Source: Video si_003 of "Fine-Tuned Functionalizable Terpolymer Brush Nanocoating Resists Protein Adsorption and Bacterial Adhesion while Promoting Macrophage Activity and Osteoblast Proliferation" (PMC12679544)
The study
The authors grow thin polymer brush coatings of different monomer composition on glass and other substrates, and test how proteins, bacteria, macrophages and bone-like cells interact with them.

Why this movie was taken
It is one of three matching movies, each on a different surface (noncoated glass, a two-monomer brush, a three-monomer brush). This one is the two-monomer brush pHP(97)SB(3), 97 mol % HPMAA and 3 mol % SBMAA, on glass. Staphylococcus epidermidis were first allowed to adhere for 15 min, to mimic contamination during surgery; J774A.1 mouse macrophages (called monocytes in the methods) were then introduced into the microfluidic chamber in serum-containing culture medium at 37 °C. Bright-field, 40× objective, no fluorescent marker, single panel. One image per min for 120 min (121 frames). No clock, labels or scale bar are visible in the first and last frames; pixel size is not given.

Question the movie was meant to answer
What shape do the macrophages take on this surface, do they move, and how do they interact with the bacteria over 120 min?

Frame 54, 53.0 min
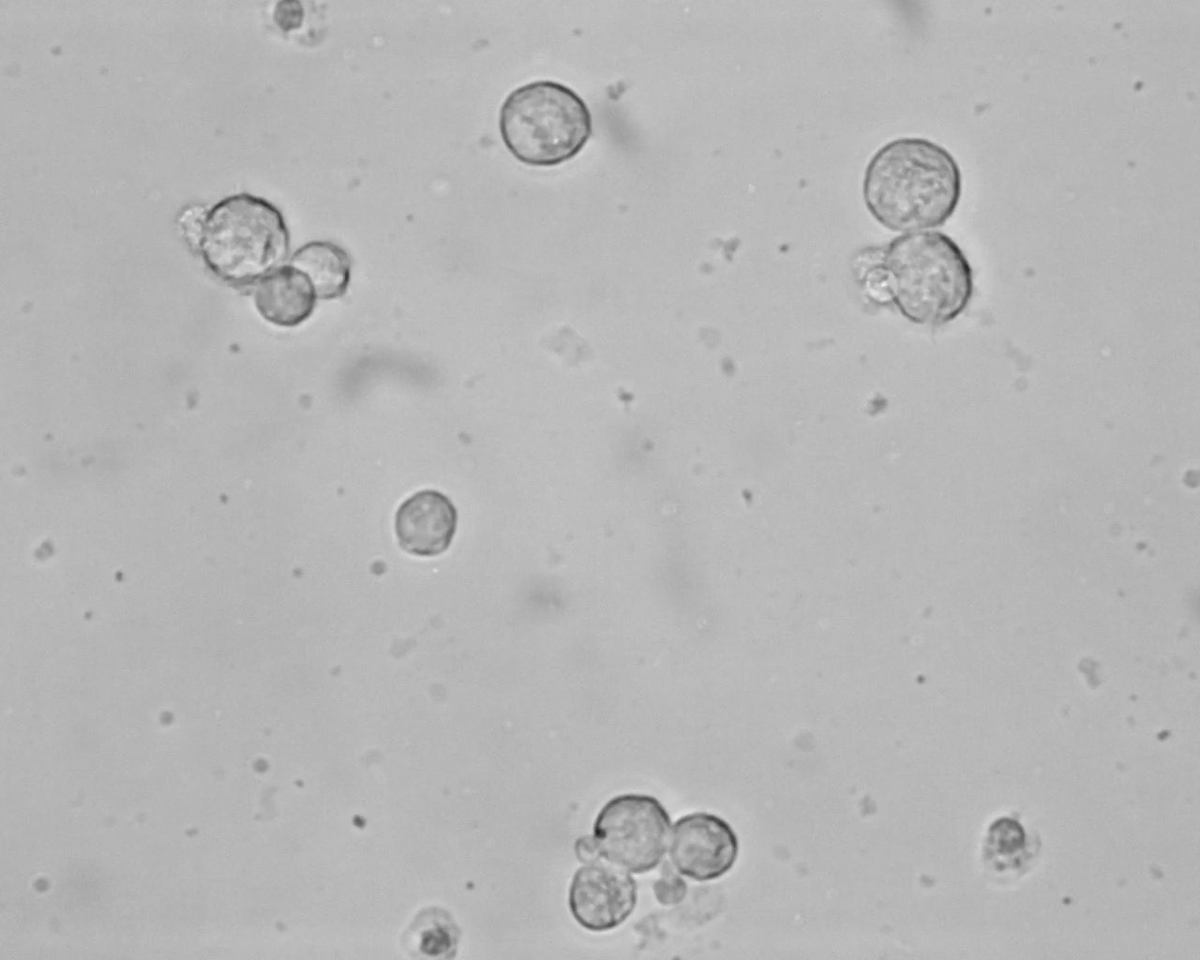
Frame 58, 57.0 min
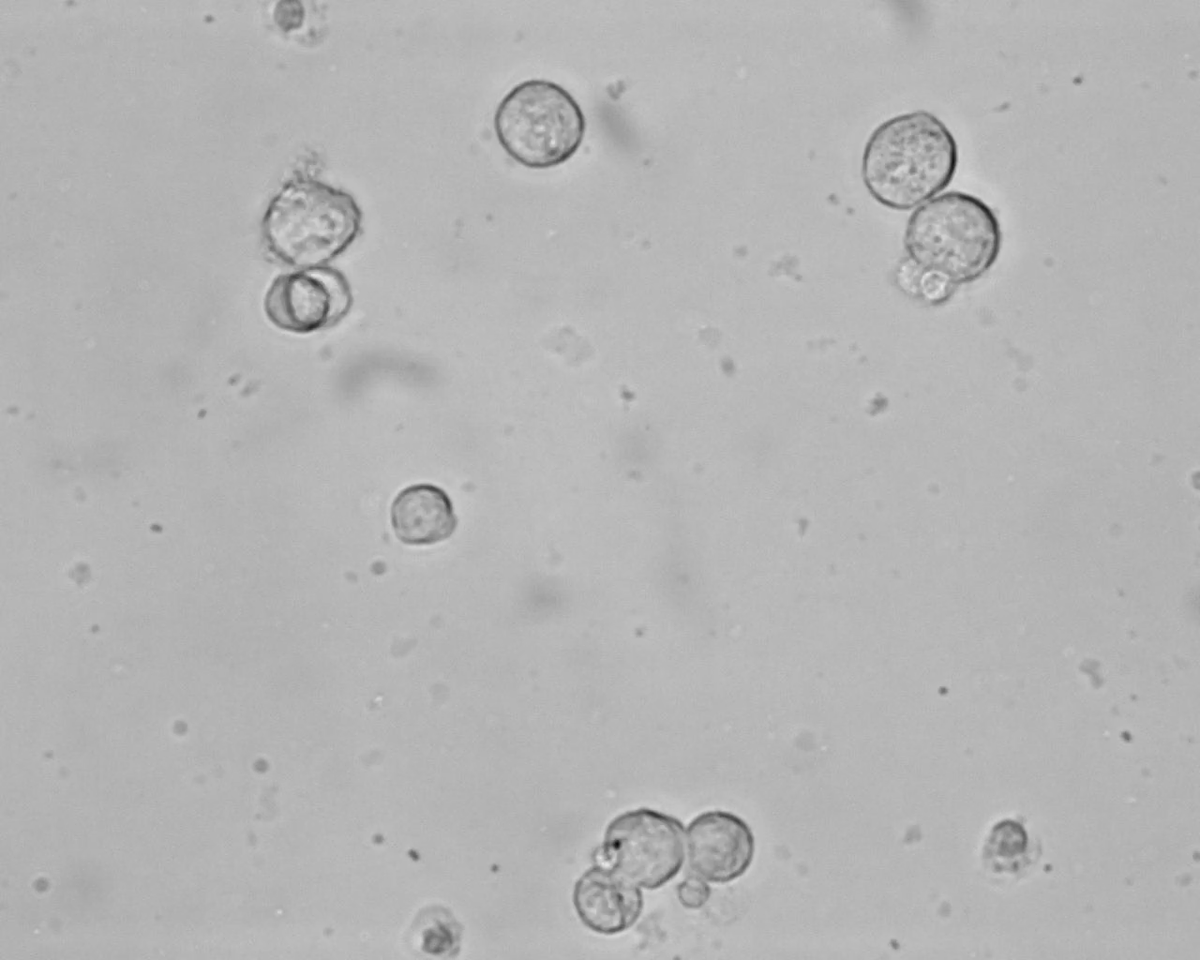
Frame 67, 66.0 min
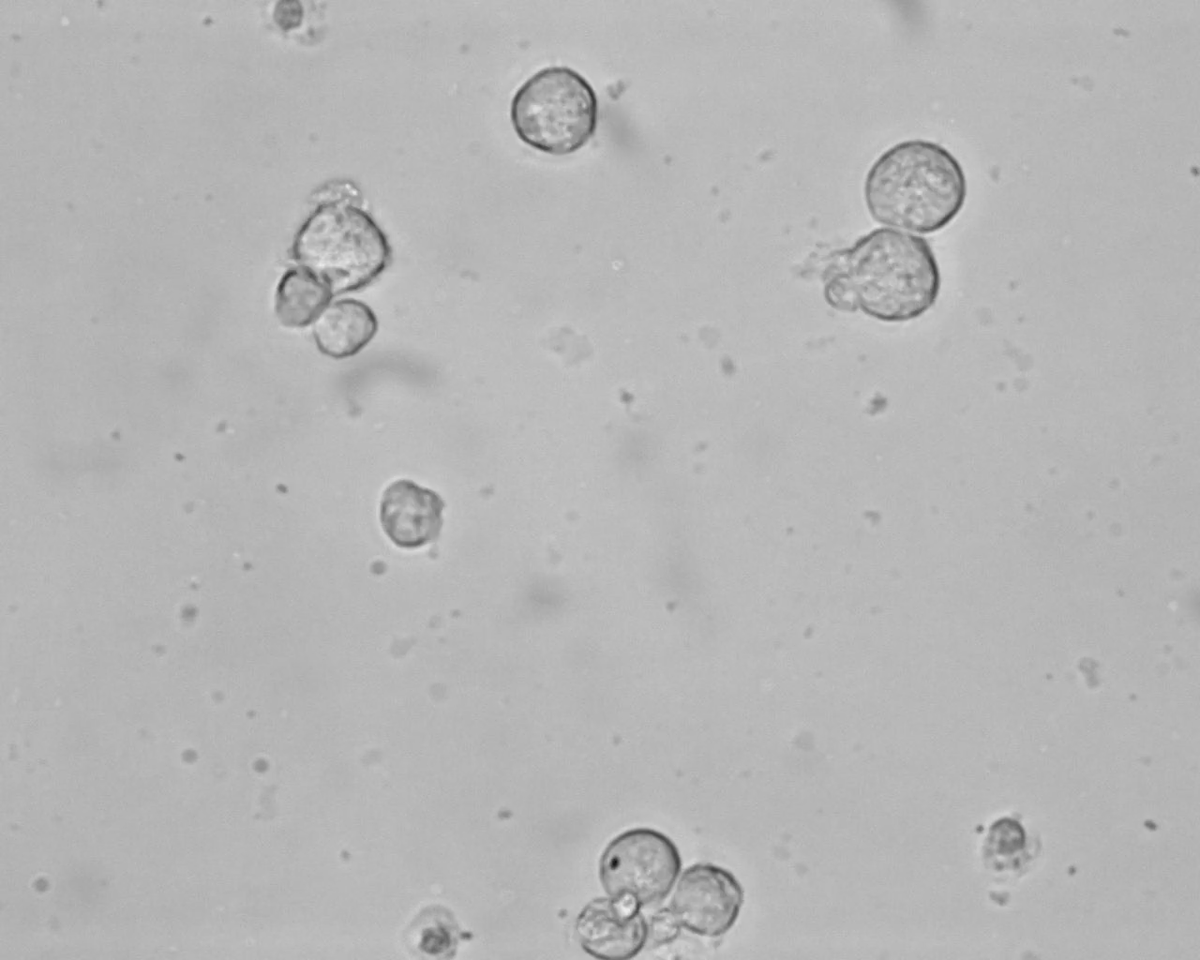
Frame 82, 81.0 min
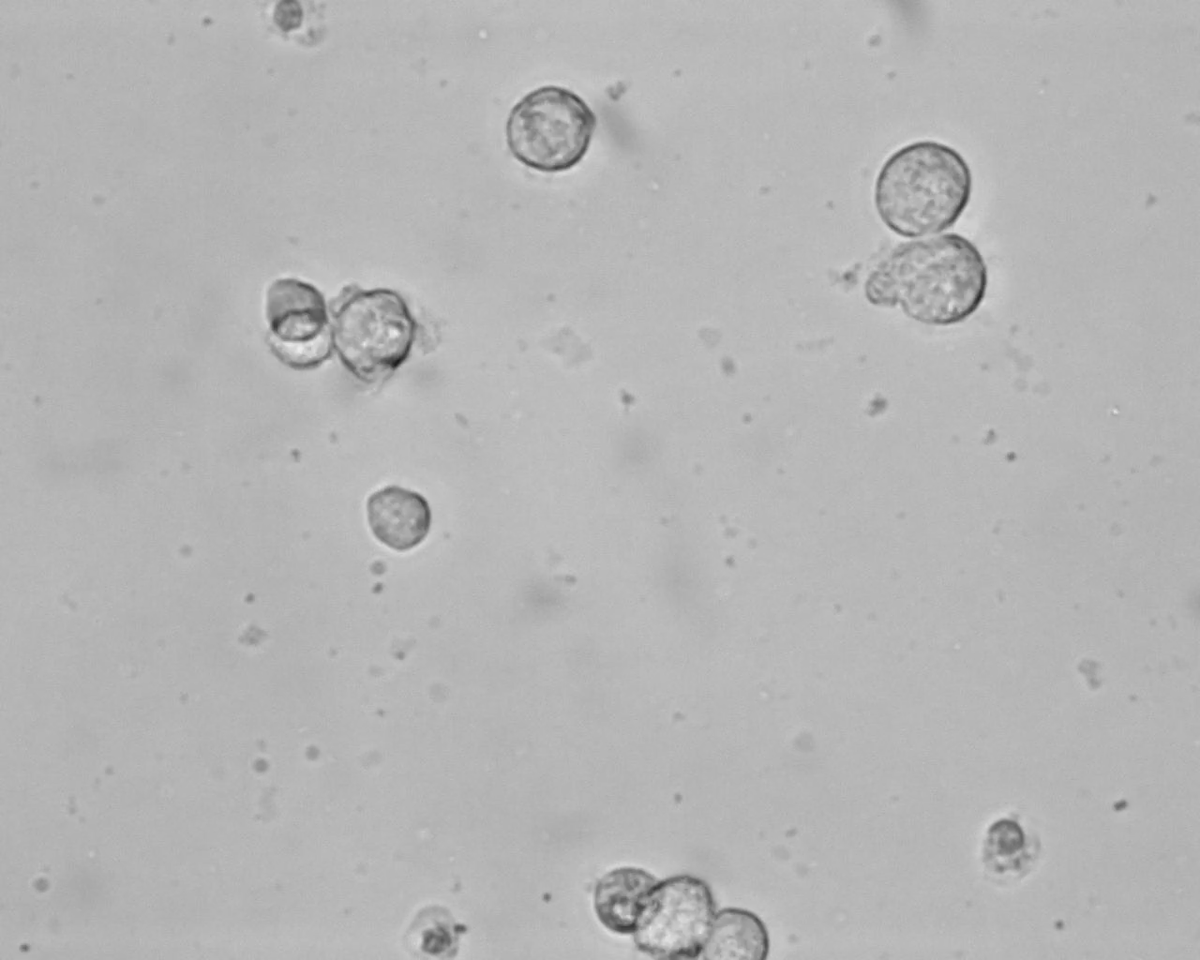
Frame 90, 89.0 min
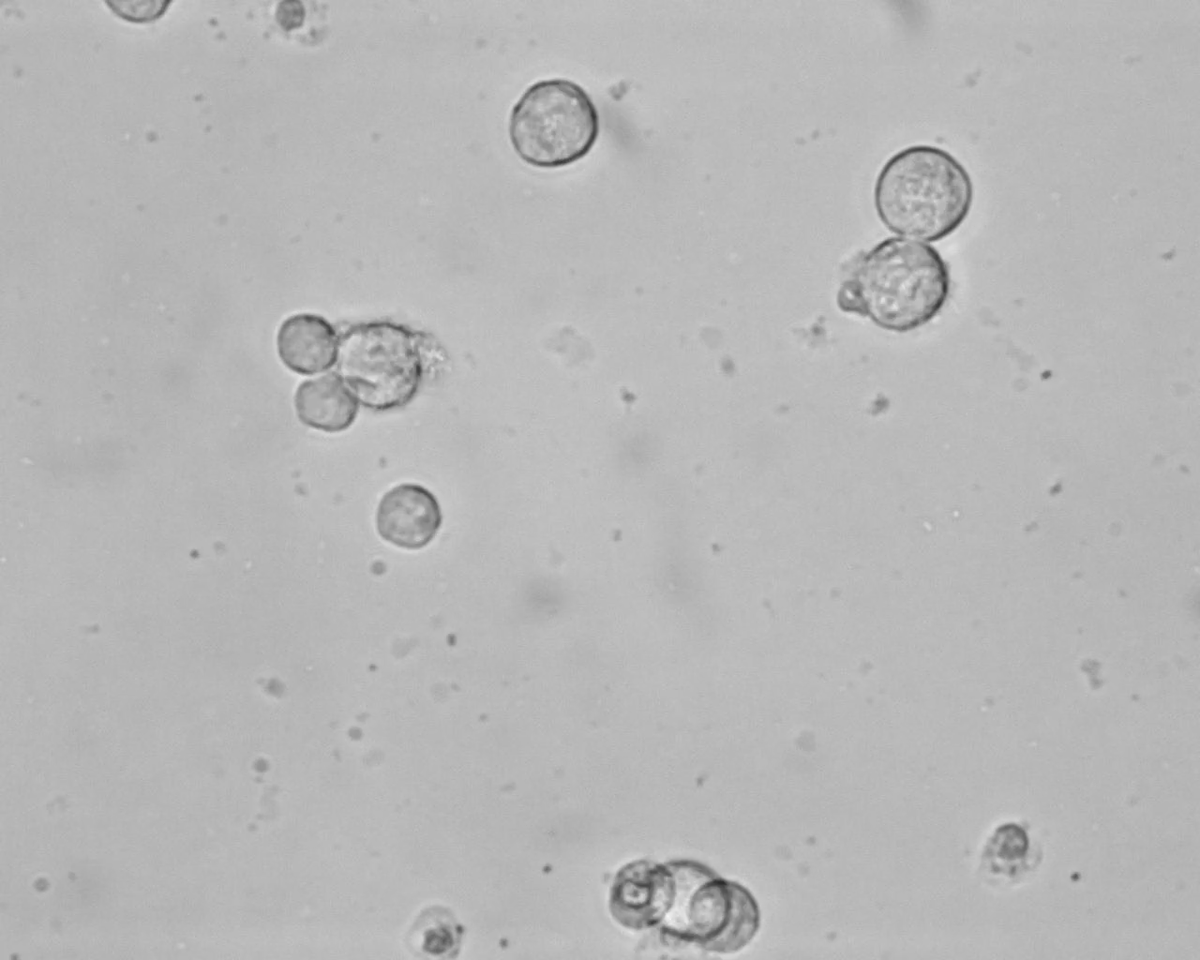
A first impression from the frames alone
Three-cell cluster turns mainly one way through well over half a turn while keeping a lobe-opposite-neighbours polarity. Seen: the granular lobe goes from the outer side of the large cell at 53 min, through the top by 57 min and the opposite side at about 82 to 98 min, to the bottom by 113 to 116 min. The small pair moves round the same way and stays roughly opposite the lobe. Much of the turn comes in fast episodes, at about 54 to 57 min and 98 to 99 min, and the lobe swings back partly at 120 min. The notes record separate partial turns but not the sustained sense of rotation or the fixed lobe-to-pair axis. Inference: a stable front-rear axis set by cell-cell contact, with a uropod-like lobe at the free pole, could drive slow rotation on a slippery surface; random torque or flow could also do so.

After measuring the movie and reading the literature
Loosely held macrophage clump turns as one body
On a slippery polymer coating, one clump of three macrophages turned almost as a single body through about 260 degrees in an hour; other clumps turned the other way or wobbled back, so a steered rotation is not shown and the cause of the turning is untested.

What cannot be settled comes first. There is no actin, myosin or uropod marker, no inhibitor, and only one cluster of this layout, so the proposed cause is untested.

The movement itself is real. On the two-monomer brush, a large macrophage with two small cells attached turned clockwise on screen by about 265 degrees between frames 54 and 117; the granular lobe on its far side turned about 283 degrees. A separate texture measurement gave 259 degrees for the pair. It then turned back about 40 degrees. About half of the turn came in two bursts, frames 54-58 and 99-104.

The lobe stayed 172 +/- 7 degrees from the pair in my unblinded readings, and the two turned together in 5 of 5 stretches, reversal included. Any mark on a stuck-together aggregate would do that, so it is not evidence of an actively kept polarity. The lobe neither trailed nor led travel (mean cosine -0.08 +/- 0.13). It already lay roughly opposite the pair when there was no net turning, and a second ruffle then faced the pair. In the one other cluster with a granular lobe, the lobe was not held opposite the neighbour.

Of three algorithm-tracked brush clusters, one turned clockwise, one counter-clockwise by about 150 degrees, and one swung back and forth. The bias in the main cluster is nominal in a window chosen because it turned (t about 2), absent over the film (t 1.1), and borderline in block sign-flip tests (net p about 0.1, range p 0.03).

Several results go against a purely chance reading. Squared angle grew faster than linearly in two clusters. Within each brush movie, the large turns share a sense: the bottom cluster of the main movie also turned clockwise early, and three si_004 groups all turned counter-clockwise, though only one of these was tracked. Local shear could do this. A nearby single cell did not share the large cell's motion during the turn, but it drifted about 200 pixels earlier, and no flow field was measured.

One doublet on glass stayed within 31 degrees. It touched other cells, so the contrast is suggestive only, but it fits the paper's Figures 5 and S9 and text: cells on brushes stay round and wash off.

The paper does not describe rotation. The nearest paper opened shows small epithelial colonies rotating in either sense. Only a single macrophage example is new. The best reading is a weakly held aggregate turning irregularly.

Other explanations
1. Local flow, shear or tilt of the chamber (about 18%). For: the sense is common within each brush movie (see above); debris drifts; the chamber was loaded by flow. Against: in frames 54-117 the single cell below moved (dy -10, dx -11 px) while the large cell moved (dy +86, dx +206 px); in the 98-104 burst (-2, 6) against (14, 35); x steps are uncorrelated or negative, -0.06 to -0.47. Against this in turn: y steps correlate weakly, 0.18-0.25, and in frames 1-54 the single cell drifted (dy 48, dx 195 px), so passive drift does occur. The right doublet in the same field wobbled without net turning. No flow field was measured.
2. Contact-set front-rear axis with a uropod driving the turn (about 8%). For: tight opposite offset for an hour, and a looser one earlier. Against: lobe neither trails nor leads (mean cosine -0.08 +/- 0.13); 0 of 1 other lobed cluster keeps it; axis present in frames 1-54 without net turning; a second ruffle faces the pair early. Lobe identity untested: uropod, pseudopod or debris.
3. Intrinsic persistent or chiral rotation (about 8%). For: faster-than-linear angle growth in 2 brush clusters. Against: opposite senses between the two brush movies, reversals, no significant whole-film bias.
4. Tracking or projection artefact (<1%): eye and algorithm agree.

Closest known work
Nearest opened: PMC9943890 (passages): small T84 epithelial colonies rotate coherently, clockwise and anticlockwise equally often, each persistent. Same: a cohesive small group turning, no common sense across groups. Differs: adherent epithelium, many colonies, persistent for 12 h.
PMC10427406 (passages): macrophages on pure PEG stay round and non-adherent. Same: surface behaviour. Differs: no rotating clusters in the passages read; its uropods are on cells crossing gaps.
PMC5382290 (abstract opening only, not opened): running and rotating border cell clusters in vivo.
PMC12679544 (source): mobility and easy wash-off, no rotation.
Left as new: only the example of a weakly attached macrophage trio co-rotating on a zwitterionic-containing brush (n = 1). Ten searches matched titles and abstracts only, so absence in print is weakly tested.

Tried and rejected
The first Hough/Viterbi tracker swapped the large cell with its neighbours after about frame 50 and was redone with hand anchors; threshold segmentation merged with background. Tested and not supported: lobe trailing or leading motion; the fast bursts as drift shared with the single cell; one handedness across both brush movies. Judged by eye only: bottom cluster of the main movie, two si_004 groups. Not run: measured flow field, blinded lobe reading, many-cluster statistics. Cannot be run here: actin, ERM and inhibitor tests.

